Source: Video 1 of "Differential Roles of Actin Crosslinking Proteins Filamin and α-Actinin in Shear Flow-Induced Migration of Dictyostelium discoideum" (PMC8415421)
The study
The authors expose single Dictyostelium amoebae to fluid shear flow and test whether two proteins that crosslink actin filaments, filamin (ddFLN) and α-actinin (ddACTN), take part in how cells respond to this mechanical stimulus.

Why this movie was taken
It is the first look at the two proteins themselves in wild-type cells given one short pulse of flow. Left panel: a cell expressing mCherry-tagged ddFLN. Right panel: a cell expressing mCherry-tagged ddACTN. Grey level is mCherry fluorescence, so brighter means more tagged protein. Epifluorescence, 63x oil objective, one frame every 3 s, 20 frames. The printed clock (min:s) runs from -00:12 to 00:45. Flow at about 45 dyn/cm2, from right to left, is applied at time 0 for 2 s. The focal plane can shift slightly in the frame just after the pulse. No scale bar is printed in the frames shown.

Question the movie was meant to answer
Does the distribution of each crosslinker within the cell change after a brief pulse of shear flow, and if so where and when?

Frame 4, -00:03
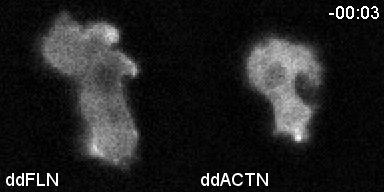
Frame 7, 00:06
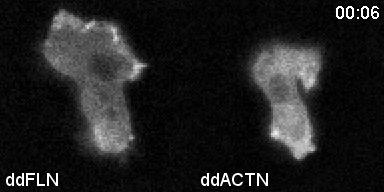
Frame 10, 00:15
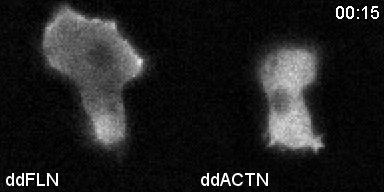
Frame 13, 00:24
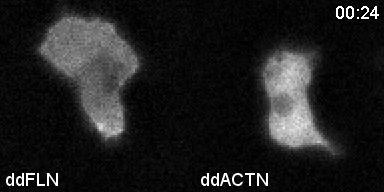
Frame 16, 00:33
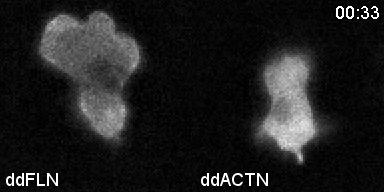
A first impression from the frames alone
Filamin recruitment has an order: flow-facing side and top first, downstream flank about one frame later, last focus back at the upstream corner. The frames show filamin on the top corner and blunt upstream projection at 3 s, along much of the flow-facing flank at 6 s with only weak signal on the downstream flank, and on both flanks at 9 s. By 15 s the rim is thin and brightest at the upstream corner, and by 18-21 s it is gone. My inference is that recruitment either spreads across the cortex from where force or pre-existing actin was highest, or is a global response that becomes visible first where filamin was already present. A spreading, self-limiting cortical response would say more than a uniform one. The 3 s interval, the softer focus at 3 s and the existing upstream projections all limit this reading.

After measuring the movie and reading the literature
Filamin rim's apparent order mostly predates the flow
In one amoeba given a two-second push of flow, filamin seemed to gather on the flow-facing side first, but that side was already bright before the push, and the largest rise came in the same frame on the flow-facing corner, the top and the far flank.

The tests that would settle this cannot be run: faster frames, reversed flow and more filamin cells. A test of my own first idea, that protrusions respond first, came out against it. What follows concerns one filamin cell.

After a 2 s pulse of flow from the right, filamin forms a rim around the upper body by 9-12 s and loses it by 18-21 s. The first reader saw an order: flow-facing side and top, then the downstream flank, then a last focus upstream.

The downstream flank is indeed late in level, at 1.33 times cytosol at 6 s and 1.84 at 9 s, and the upstream corner is brightest at 15 s. But the flow-facing edge was already at 2.0 before the pulse and 2.4 at time zero; it fell afterwards. The upstream corner was also raised beforehand. The largest single-frame jump falls between 6 and 9 s in three of five regions, on both sides: upstream corner +0.58, top +0.51, downstream flank +0.52. Rise does not rank with upstream position.

One region was early, the top-left corner on the downstream side, +0.50 at 3 s. In the same cell, frames without a pulse gave jumps up to 0.41, so this is only slightly beyond ordinary protrusive activity. Edge convexity did not predict early rise (Spearman -0.03 and -0.02).

In two of two other flow cells with a usable rim, both halves rose in the same 6 s frame; one carries filamin without its actin-binding domain, the other a Ras reporter. Against this, the α-actinin cell brightened only on its upstream side, where it was also closing a notch, and the filamin cell's upstream corner was further along by 6 s than its downstream flank.

The best reading, an inference at about 65%, is a whole-cortex rise over spots that predate the flow. This resembles the reader's second option, a global response visible first where filamin already was, but only for the upstream spots. Spread, force-set order and an optical effect at a sloping edge are not excluded. Cause is untested; no actin marker is present.

Figure 1A of the source paper shows this same cell with arrowheads on both flanks and the bright upstream spots at 0 s. The paper omits 3 s because of focus shifts and measures only cytosolic loss. The transient rim is therefore reported, the order is not, and the flow-facing-first order is not supported by these pixels.

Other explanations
1. Force-set, upstream-first order: about 8%. For: upstream corner strongest at 9-15 s; ddACTN cell brightens upstream only, though its shape is closing a notch there. Against: no rank with upstream position, early downstream-side corner, 0 of 2 other cells.
2. Existing projections respond first: about 10%. For: top-left corner was a dim projection at 0 s. Against: direct test failed; edge convexity at 0 s does not predict rise at 3 or 6 s (Spearman -0.03 and -0.02). The convexity measure is coarse.
3. Spread along the cortex: about 8%. For: top-left signal at 3-6 s borders the flank that fills at 9 s. Against: a separate lower-left patch at 9 s; 3 s sampling cannot show a front.
4. Optical effect at a sloping downstream edge: about 9%. For: that edge is less steep before the pulse. Against: no overall drop in steepness at 3 s; but steepness also depends on rim brightness.

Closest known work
Nearest opened: PMC8415421 (the source). Same cell, same transient rim, on both sides. Left over as new: only an unreplicated early top-left corner and a late downstream flank in one cell.
PMC6413885 (opened as keyword passages only): cortical waves of signalling and cytoskeletal proteins in Dictyostelium, no shear; no shear or filamin passage was returned.
Artemenko et al. 2016: not opened (guessed id not in the collection); the source cites it for a global response that comes before upstream bias.
PMC3919814: abstract only; PKD2 in shear-driven motility.
Searches 16-18, 23-25, 29-31 and 35 gave no report of filamin order around the edge under flow; open collection only.

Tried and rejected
My first version claimed that existing protrusions respond first. Tested in a check and dropped: convexity at 0 s does not predict the early rise in the ddFLN cell (-0.03, -0.02), with mixed values in the two other cells (0.31 and 0.32; -0.45 and 0.07). My top-left 'clearest new signal' is weaker than first stated, being close to pulse-free jumps. A fixed-band rim measure was replaced. A sector-mean profile missed the rim plainly visible in Video 6, failed that positive control and was dropped; edge-normal profiles find it. Cannot be run here: faster sampling, reversed flow, more ddFLN cells.

